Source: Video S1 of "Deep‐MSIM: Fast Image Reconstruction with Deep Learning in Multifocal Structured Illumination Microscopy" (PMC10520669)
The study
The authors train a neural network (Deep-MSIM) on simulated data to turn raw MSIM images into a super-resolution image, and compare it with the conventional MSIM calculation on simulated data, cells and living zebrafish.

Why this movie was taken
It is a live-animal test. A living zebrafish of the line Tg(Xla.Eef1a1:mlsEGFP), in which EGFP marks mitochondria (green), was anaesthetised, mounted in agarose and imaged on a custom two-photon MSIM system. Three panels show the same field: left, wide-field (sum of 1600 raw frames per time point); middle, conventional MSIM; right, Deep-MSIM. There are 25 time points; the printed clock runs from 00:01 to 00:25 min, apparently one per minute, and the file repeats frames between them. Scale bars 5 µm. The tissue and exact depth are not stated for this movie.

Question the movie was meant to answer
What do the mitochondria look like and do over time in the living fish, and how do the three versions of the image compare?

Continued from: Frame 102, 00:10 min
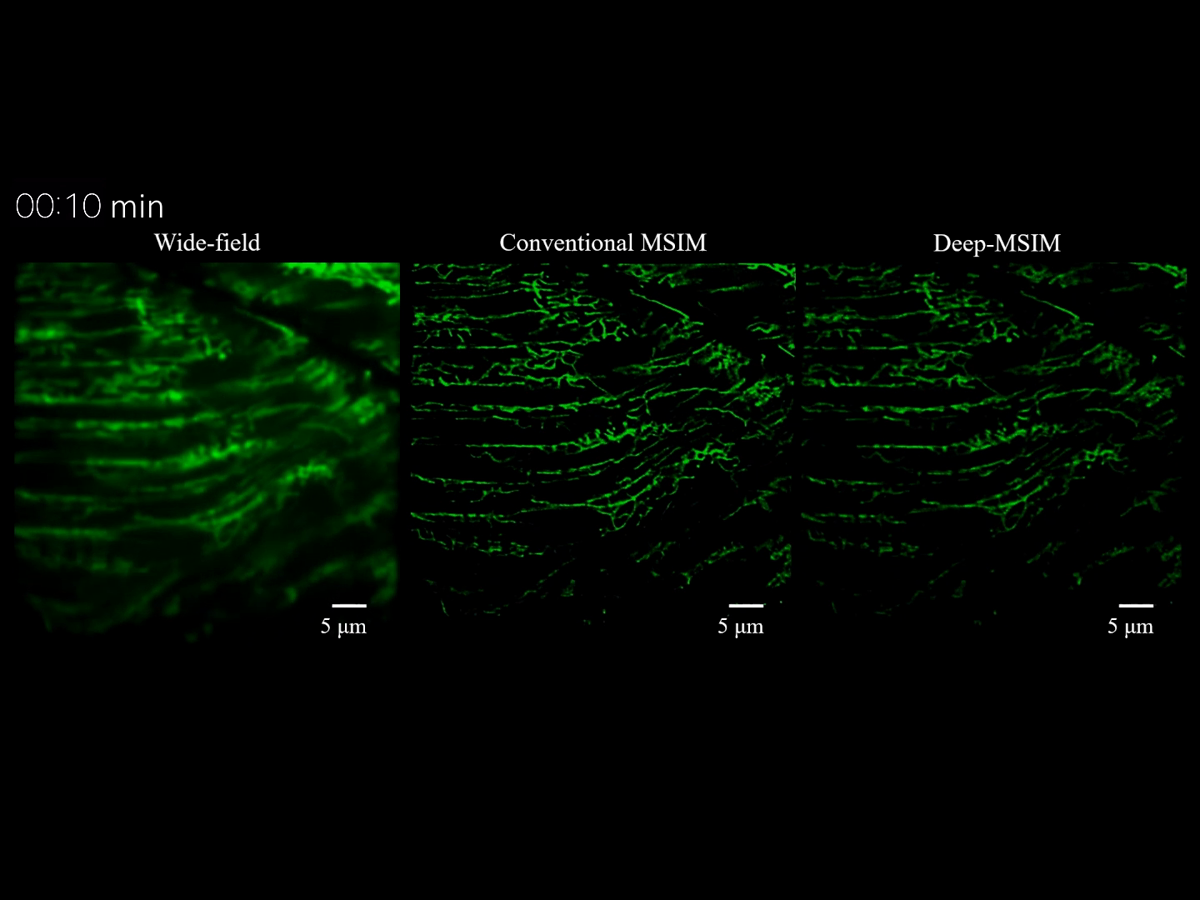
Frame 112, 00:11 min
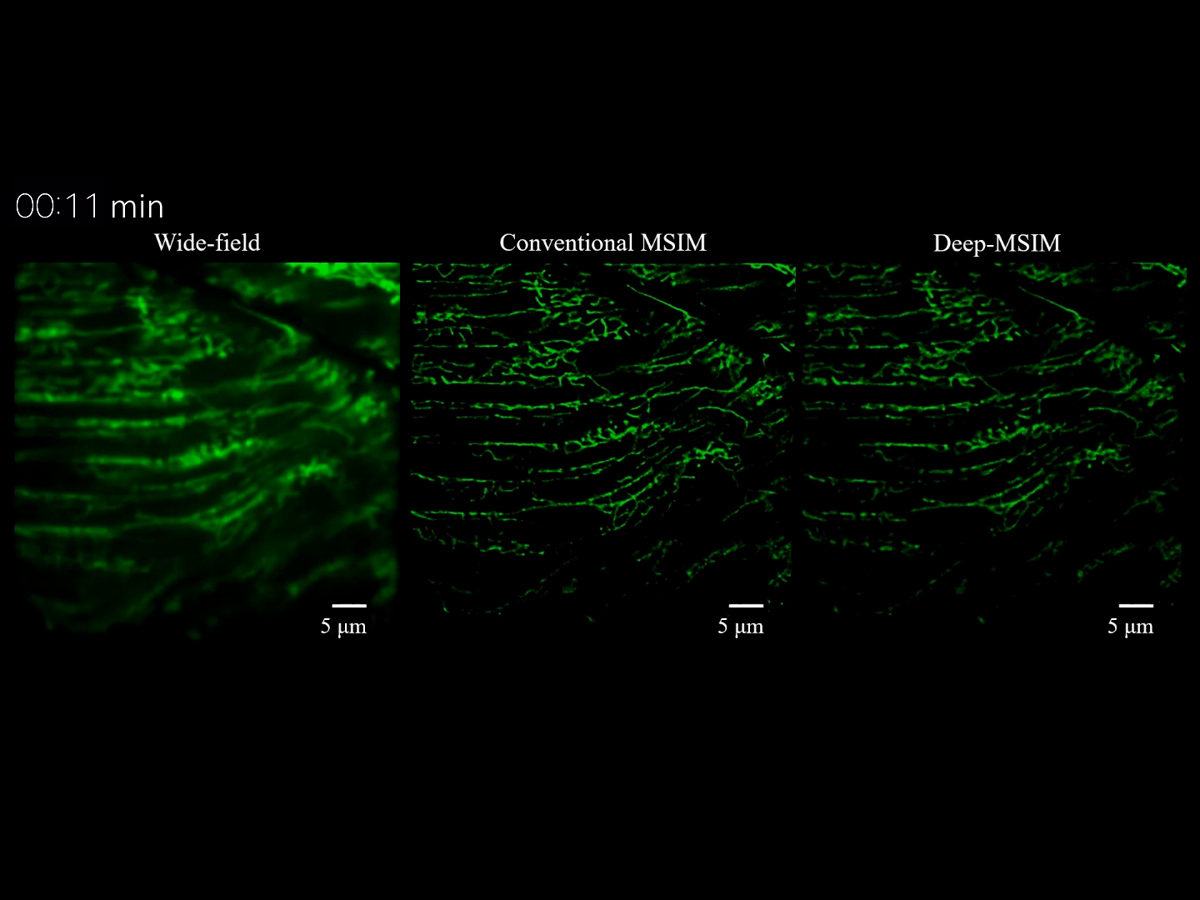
The tissue keeps easing back toward the oblique gap, now by about 0.3 µm, and carries its mitochondria with it. Rows on both sides of the gap share the movement, and it is smaller than the half micrometre of the previous minute, so the return is slowing, as expected if stretched tissue or agarose is relaxing after the lurch.

The optical section probably shifts slightly as well. A thin thread below the oval clear space sharpens, and the curved filament beneath the long row becomes clearer and longer. The straight mitochondrion beside the gap keeps its length once the shared movement is allowed for, and the loop in the lower web persists. These few changes favour a small change of depth over growth or division. The long lanes persist, and nothing suggests that the earlier lurch triggered delayed fragmentation.

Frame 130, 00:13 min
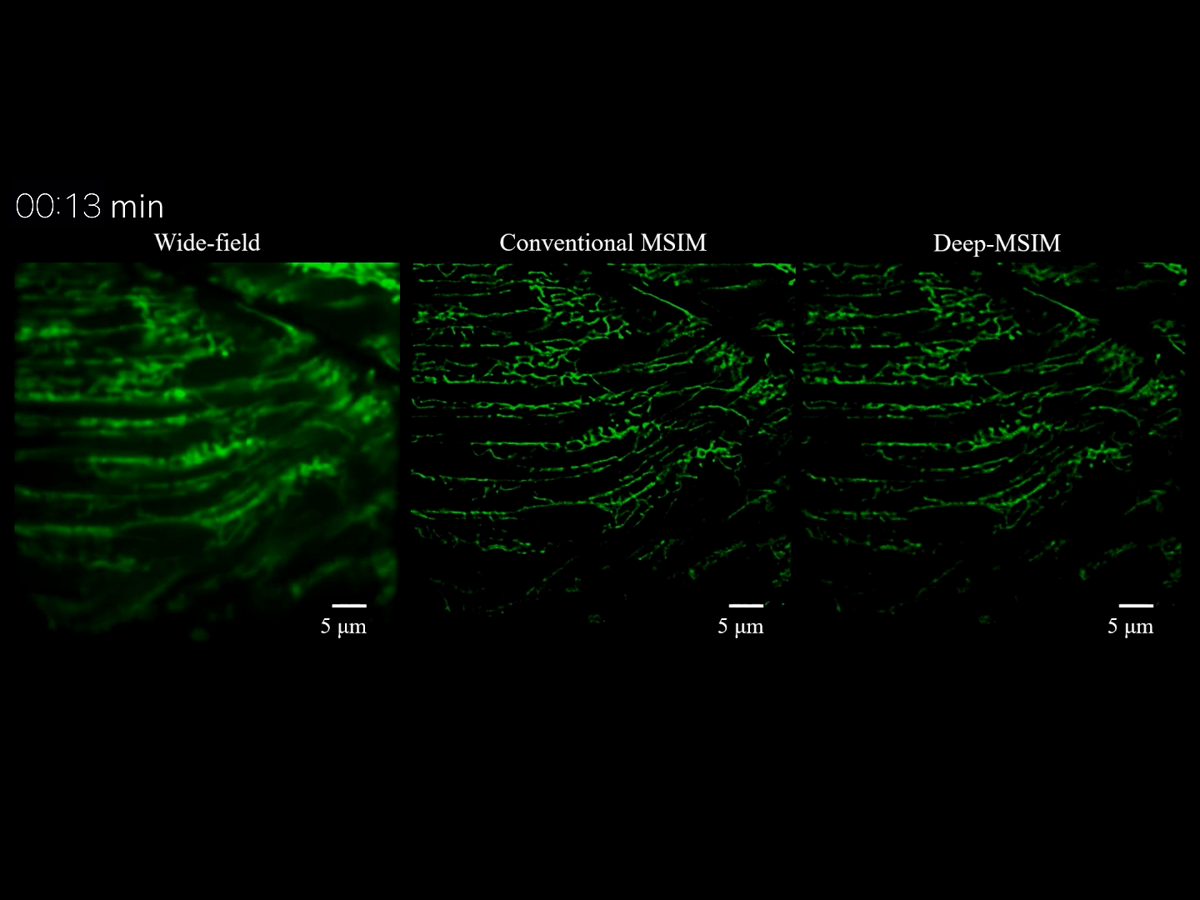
The tissue continues its slow return toward the oblique gap, by about 0.3 µm, and carries its mitochondria with it. The straight filament beside the gap, the bright row end below the oval clear space and the mitochondria beyond the gap move together. Over the three acquisitions since the lurch, the tissue has now recovered roughly 1 µm, about a third of what it lost. Partial elastic recoil would do this, although slippage or slow relaxation in the agarose could do the same.

The optical section probably changes slightly too. The diagonal thread below the oval space becomes clearer, while the streak trailing from the straight filament's end weakens and the curved filament near the gap looks thinner in both MSIM versions. Because these changes coincide with the shift, they are weak evidence for mitochondrial remodelling. The parallel lanes persist, with no widespread fragmentation about four minutes after the lurch.

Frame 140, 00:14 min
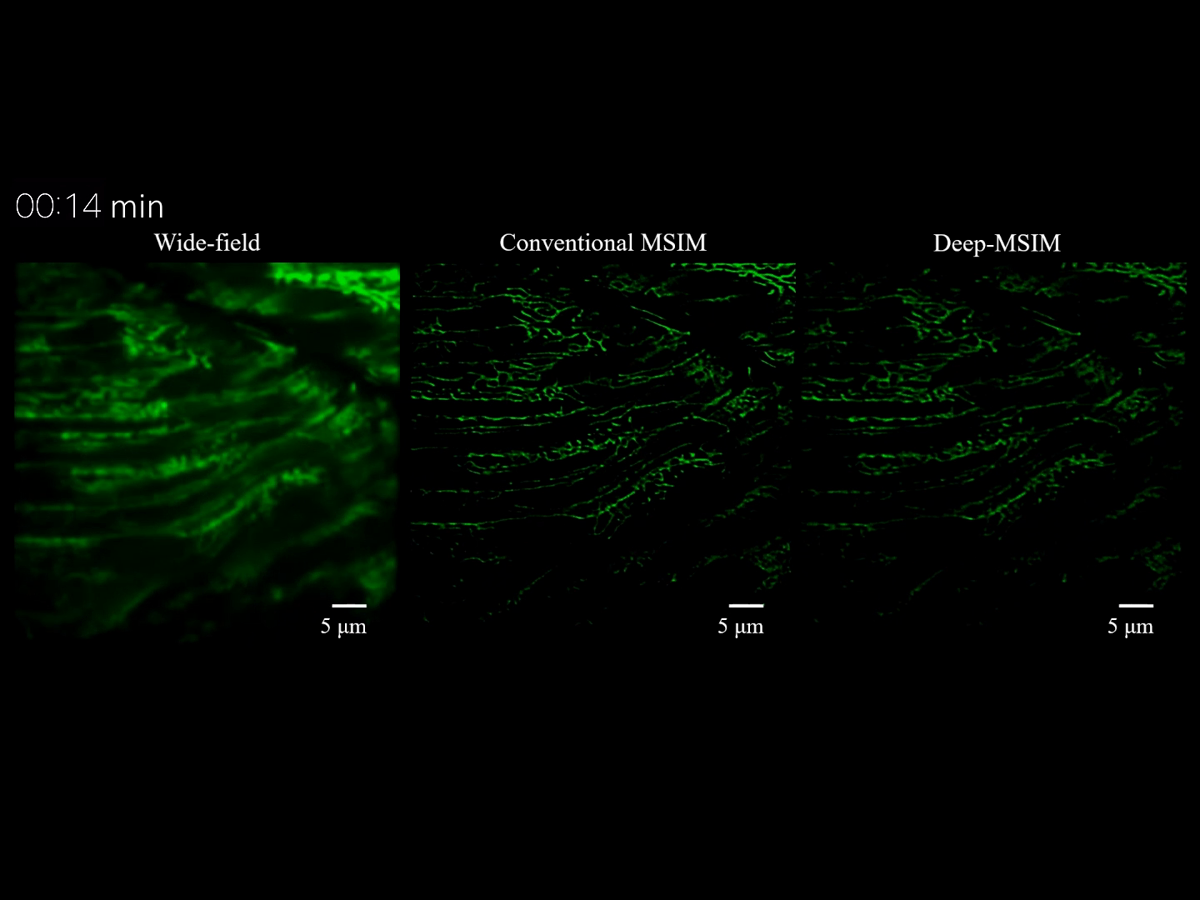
The tissue lurches again, carrying its mitochondria about 3.5 µm, mainly along the fibres away from the oblique gap. The straight filament, the bright row end, the cluster beside the gap and the mitochondria beyond it all shift by nearly the same amount. Such shared motion points to whole-body movement or agarose slippage rather than shortening of one fibre or mitochondrial transport. Two lurches in the same direction, each against a slow creep toward the gap, suggest a repeated disturbance rather than a single one.

The optical section probably changed depth too. The ladder-like cluster becomes rows of short pieces, the lower web largely fades, and the straight filament now appears as two offset, parallel pieces. Beyond the gap, more of a bright, branched network enters view, perhaps from a mitochondria-rich neighbouring cell.

The dotted look in both MSIM versions is not evidence of fission. Display scaling to that bright network could hide dim connections, and tissue still moving while the many raw frames were collected could break up threads or split the straight filament in two. The long lanes persist.

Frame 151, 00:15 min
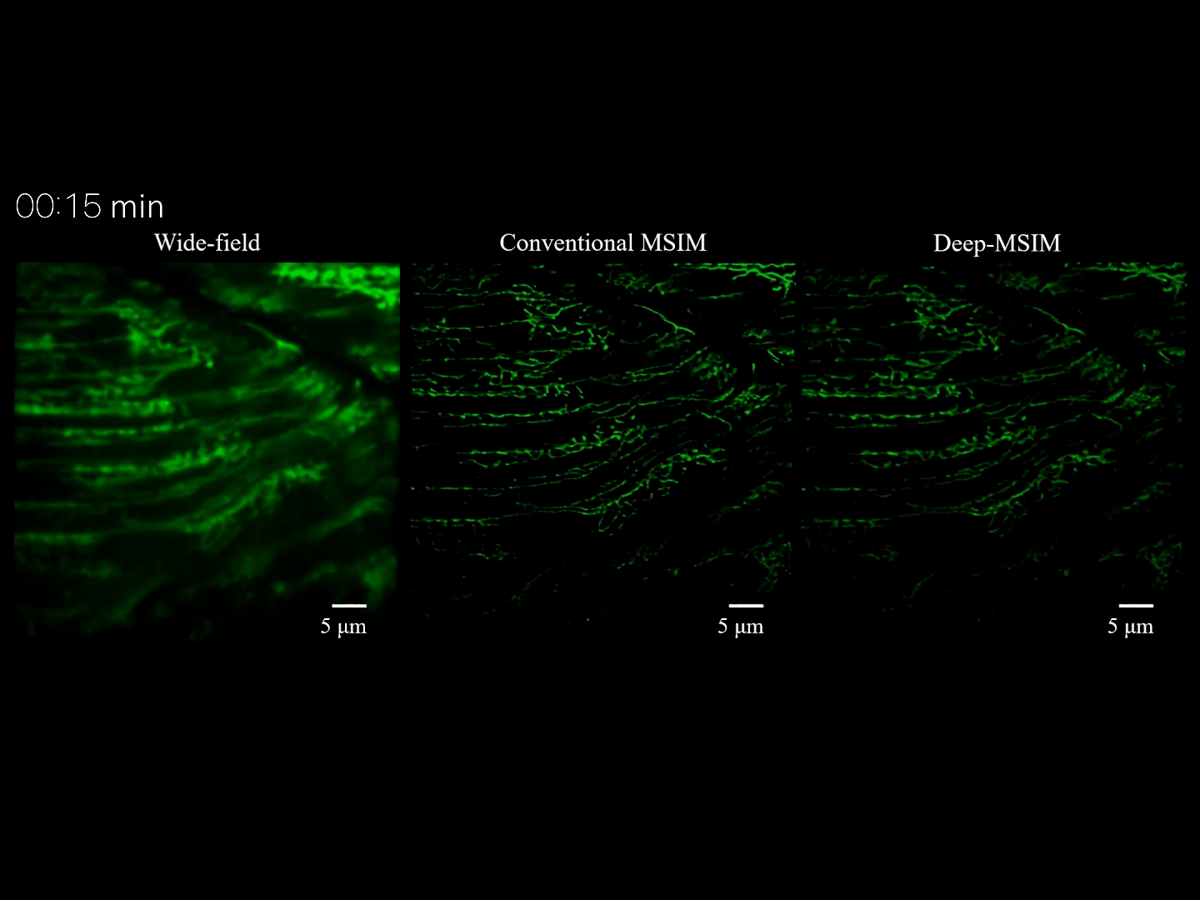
The tissue partly springs back after its second lurch, carrying its mitochondria about three quarters of a micrometre toward the oblique gap. The row end below the oval clear space, the ladder-like row and the cluster beside the gap shift similarly. A large jump away from the gap followed by a smaller return now occurs twice, at 00:09 to 00:10 and here, so elastic recoil after repeated disturbances is plausible, although agarose slippage remains possible.

The optical section probably changes as well. Beside the gap, the two faint parallel filaments give way to one curved mitochondrion with a bright, thickened end, too closely tied to the shift to be called fusion. Nearby mitochondria resolve into stacked short pieces, and threads in the bending fibres look more continuous in both MSIM versions. That continuity returning within a minute supports the view that the dotted look at 00:14 was not fission.

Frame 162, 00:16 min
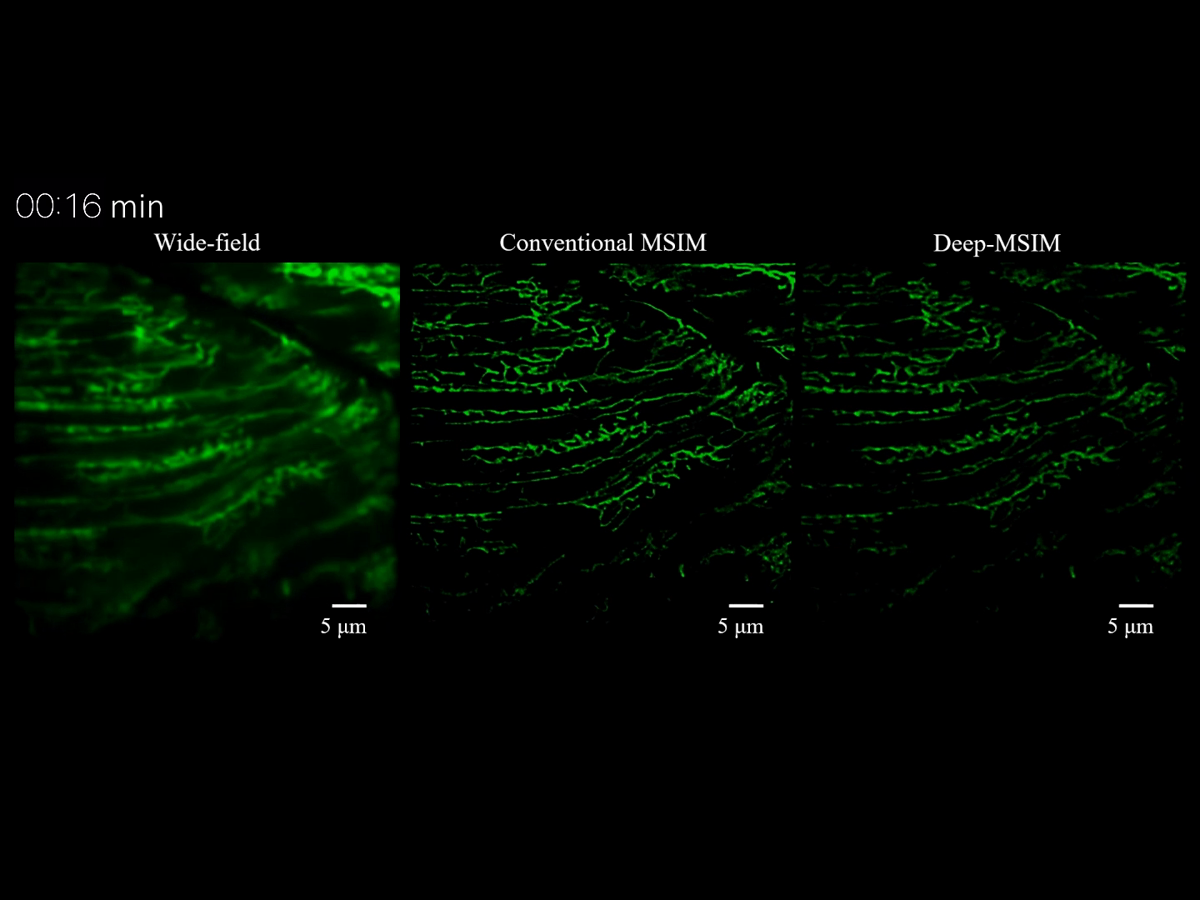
The tissue goes on springing back, so the mitochondria drift a further 0.7 µm or so toward the oblique gap over two new acquisitions, about 0.45 µm and then 0.3 µm. Rows on both sides of the gap move alike, and each move is smaller than the last, as in the return after the first lurch. Relaxation of strained tissue or agarose would slow in this way.

Measured relative to that shared movement, the mitochondrion bordering the gap loses its thickened end and extends roughly 1 µm farther along the gap. The earlier thickening was therefore probably overlap or tilt rather than swelling. Nearby, a compact bright spot gives way to two short curved mitochondria. Division could do this, but a mitochondrion seen end-on and then partly in plane fits a moving section better.

Threads in the bending fibres brighten more in conventional MSIM than in Deep-MSIM, with no matching gain in wide-field, so scaling probably contributes and this is not evidence of fusion. The network remains elongated after the second lurch.

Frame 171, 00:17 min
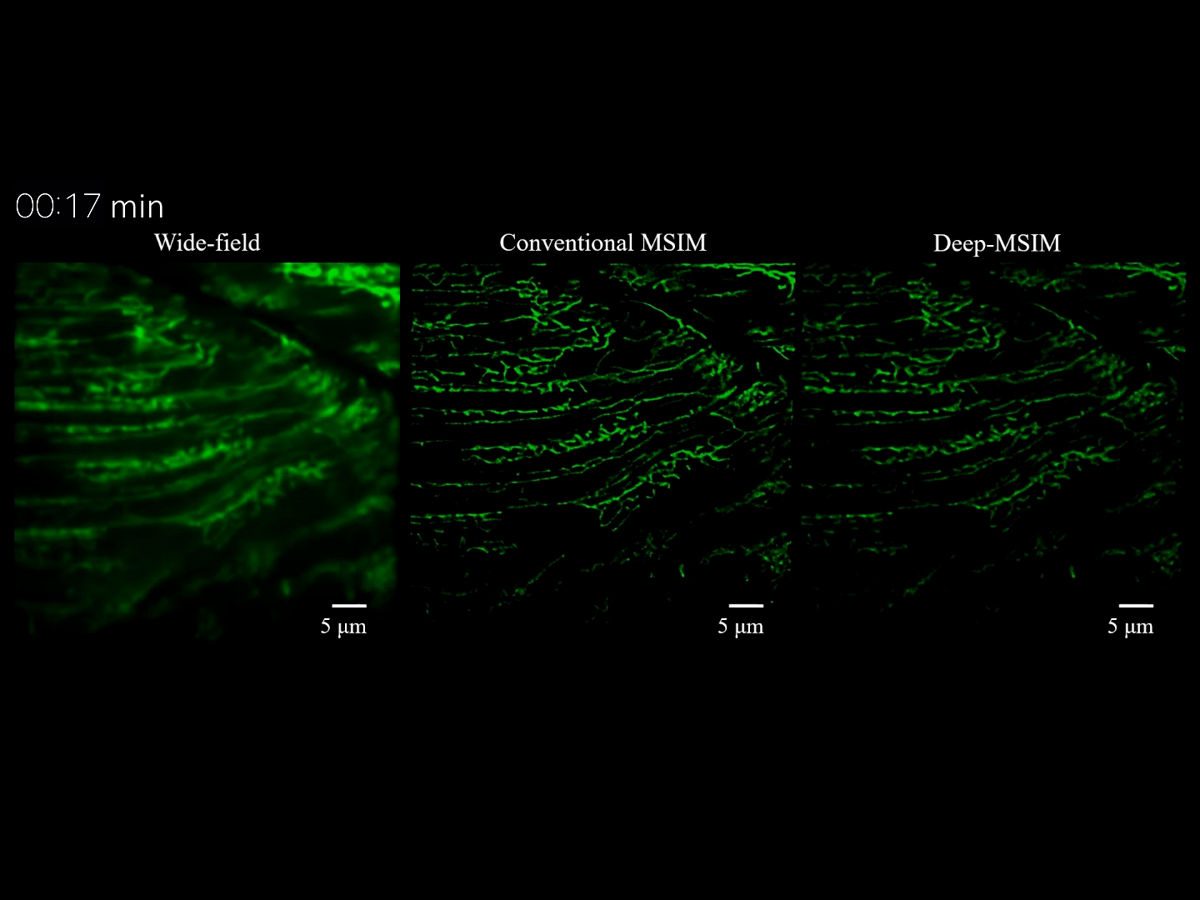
The mitochondria show no change as the clock turns from 00:16 to 00:17, because the same acquisition is still on view. The mitochondrion bordering the oblique gap, the two short curved pieces nearby, the dense branched row in mid-field and the small loop hanging from the lower web all match exactly in shape and place in all three versions. The match therefore gives no evidence of a quiet minute in the tissue, and it neither supports nor rules out fusion, division or further springback.

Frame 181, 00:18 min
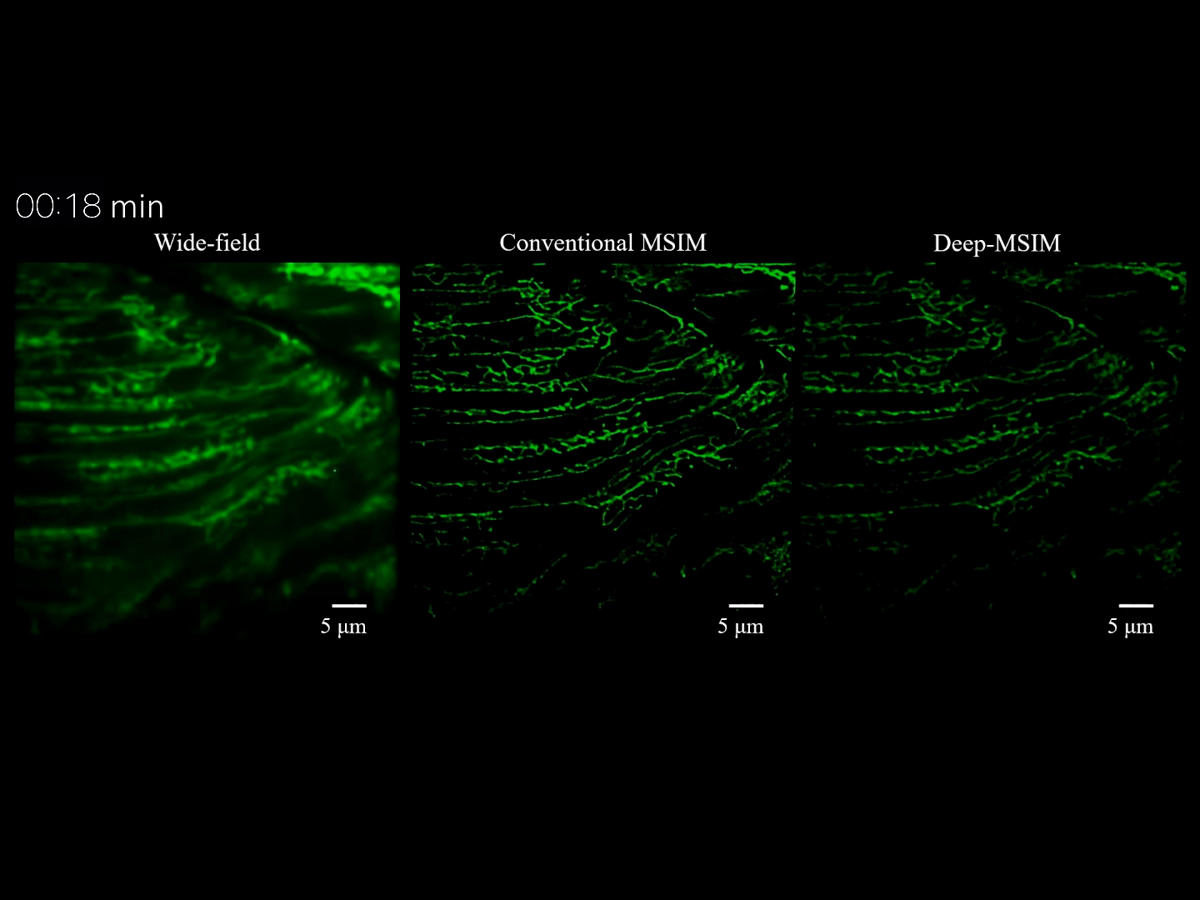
The tissue's return has slowed to about 0.2 µm toward the oblique gap, while its mitochondria probably tilt or shift slightly in depth. The mid-field row end, the branched cluster and the mitochondria in the lower web move together, and there is no third lurch.

Relative to its surroundings, the mitochondrion bordering the gap now looks about 2 µm longer, with a thin curved tip leading away from its bright, nearly unmoved body, and a narrow break separates that body from the short piece beyond it. Real extension and division are possible. However, the cluster beside the gap also opens into a clearer mesh and a fine side thread sharpens below it, while a filament beyond the gap fades, so a tilted section explains all of these more simply. The long lanes persist without fragmentation.

